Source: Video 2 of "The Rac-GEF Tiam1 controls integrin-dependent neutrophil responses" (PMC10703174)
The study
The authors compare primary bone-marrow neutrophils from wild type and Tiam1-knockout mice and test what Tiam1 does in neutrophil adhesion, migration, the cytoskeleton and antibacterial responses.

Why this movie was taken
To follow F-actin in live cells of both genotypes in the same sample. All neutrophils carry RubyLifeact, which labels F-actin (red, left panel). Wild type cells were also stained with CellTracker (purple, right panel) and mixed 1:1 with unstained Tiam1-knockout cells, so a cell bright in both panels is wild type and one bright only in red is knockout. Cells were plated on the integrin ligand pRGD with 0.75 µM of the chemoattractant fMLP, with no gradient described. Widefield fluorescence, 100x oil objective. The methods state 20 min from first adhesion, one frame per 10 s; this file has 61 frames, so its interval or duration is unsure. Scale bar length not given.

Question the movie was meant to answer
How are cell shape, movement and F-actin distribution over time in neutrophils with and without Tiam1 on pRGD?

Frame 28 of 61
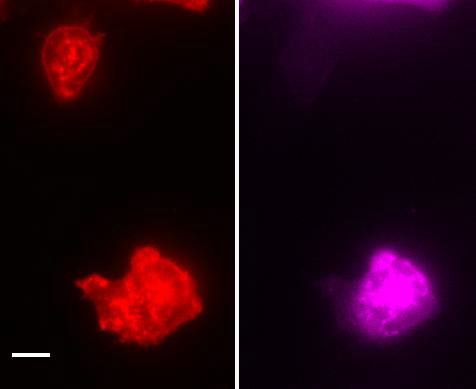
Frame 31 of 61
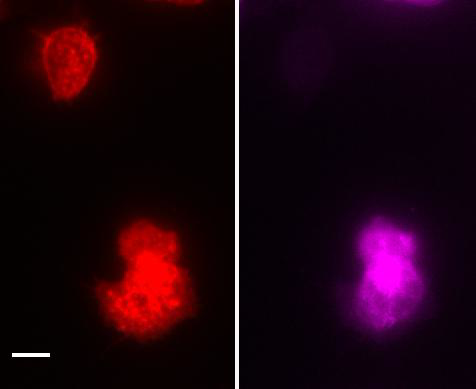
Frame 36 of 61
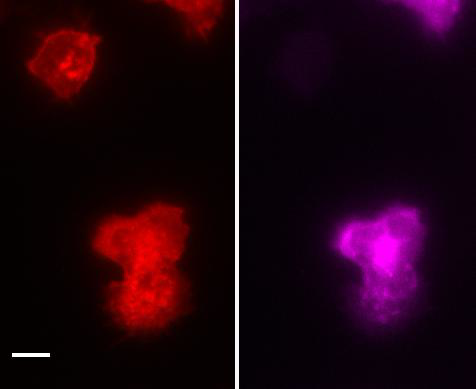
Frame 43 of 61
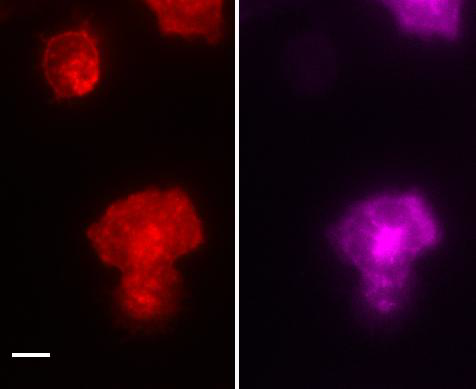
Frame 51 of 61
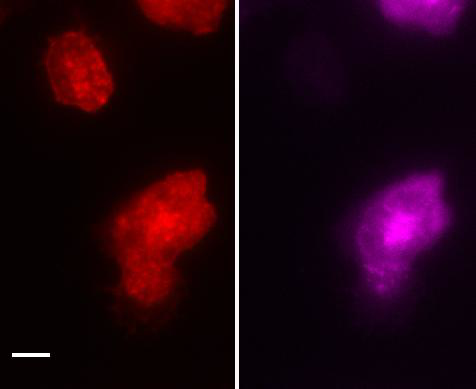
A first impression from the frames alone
The wild type neutrophil may pass its contents through a waist that stays almost fixed on the substrate. Seen: a concave waist forms behind the new front. From about 31 to 38 it hardly moves, while the dense CellTracker mass passes from its level to ahead of it and the rear shrinks behind. It creeps forward only later. Known: substrate-stationary constriction rings are described in some amoeboid lymphocytes and tumour cells. Inference: this neutrophil may empty its rear through a local constriction on open 2D pRGD, rather than only retract the tail tip. Lifeact shows no clear ring at the waist, so unspread margin between an old adhesive footprint and a new lobe is a simpler explanation. The notes report the waist and the moving mass but not that the waist stays put.

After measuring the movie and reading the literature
A crawling neutrophil's waist stays nearly still
In one white blood cell, most of the contents move from the old spread body into a new front lobe through a waist that stays nearly in place for about fifteen frames; the waist is most simply the mouth of the lobe, but whether it also contracts was not tested.

Not testable here: no adhesion marker, myosin label or contractility block exists in these movies, so the cause of the waist stays open. What follows is one cell measured fully (1 of 1).

A neutrophil that has landed and spread must gather up its old body when a new front forms. The lower wild type cell in Movie 2 does so through a visible waist. The first reader's observation holds: in frames 30-44 the left notch stays at y 271 +/- 4 and the right at 262 +/- 3 px, while front, rear and brightest CellTracker move forward. CellTracker ahead of the waist row rises from 13% at frame 27 to 70% at 37 and 91% at 61. A background speck excludes stage drift to frame 35 only. Afterwards the picture is mixed: the right notch shows no steady advance to frame 58, but a left notch appears 20-30 px further forward and the high-threshold waist moves forward, so the reader's late creep is partly supported.

Does the waist squeeze? The measurements disagree. At thresholds 60 and 90 it narrows little while the contents pass, and the CellTracker profile there stays 45-52 px wide. At threshold 120 it narrows from 51 to 30 px in frames 33-41; dimming could cause this, but I did not separate the two. Relative edge Lifeact at the waist rises and is highest of three regions in 2 of 6 frames, though absolute edge brightness falls. The body behind narrows much more, row 300 from 128 to 50 px by frame 41.

I favour, at about 70%, a passive reading: the waist is the mouth of the new lobe, left behind as the lobe widens and the old body retracts. The left corner is near the old margin from frame 23; the right one lies up to 7 px inside the cell, so the fit is only partial. Tight crossing of outlines is no evidence, since a rigid shift scores the same.

A nearly still notch was found in 3 of 4 lobe events measured: this cell, Movie 4 and, briefly, Movie 1 wild type. The Movie 1 knockout's neck creeps forward, and the automatic notch in Movie 4 is unstable. Passage was not measured in them. No genotype claim is made.

Supplementary Figure 7C shows a waisted wild type still without comment; the text passages read concern F-actin. The nearest paper opened is 'walking' Dictyostelium with side bumps fixed to the substrate. New is only this one neutrophil's concave waist and its measured transfer. Live myosin by TIRF and contractility inhibition in many cells would decide.

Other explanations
1) Active constriction fixed to the substrate that squeezes contents forward, about 15%. For: fixed place, contents pass, narrowing at threshold 120, rising relative edge Lifeact. Against: little narrowing at thresholds 60 and 90, steady CellTracker width, no rise in absolute edge Lifeact, most of the contents through by frame 37. Untested: myosin, contractility.
2) Geometry of any body that advances in front and retracts behind, about 8%. For: rigid-shift null scores the same for crossings. Against: a carried notch would move with the centroid; the notches stay within about 11 px in frames 30-44.
3) Focus, brightness or drift, about 4%. For: widefield, saturation, threshold-dependent width. Against: fixed speck to frame 35, agreeing positions at three thresholds, near-stable total CellTracker.
4) Local patch or debris holding the margin, about 3%: none seen, no brightfield for this movie.

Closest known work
Nearest opened: PMC3212573 (passages), 'walking' Dictyostelium: side bumps stationary on the substrate, taken as adhesion places, retracted after the cell passes. Same: outline features fixed to the substrate while the body advances. Differs: convex bumps in an amoeba, not a concave waist in a neutrophil. Left as new: one neutrophil with a near-fixed concave waist and the measured transfer of contents through it.
Also opened: PMC9337749 (searched for bleb neck, constriction, stationary, hourglass; no match).
Not opened, abstract openings only: PMC11068741 (bleb necks, confined monocytes), PMC3808352 (neutrophil uropod retraction), PMC3770602 (lateral projections of amoebae).
Substrate-fixed constriction rings in lymphocytes and tumour cells are a memory lead; my 10 searches retrieved no paper to compare.

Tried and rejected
Crossing-outline score: rejected, the rigid-shift null scores the same. Speck tracking with a loose window failed once the cell entered; repeated tightly, valid to frame 35. Bright-mass width above 200 narrows 56 to 39 px in frames 29-33, which would favour squeezing, but saturation and thickness confound it. Automatic notch finding in Movie 4 was unstable. Panel offsets 0-3 px, too small to matter. Myosin, adhesion and drug tests cannot be run on these files.

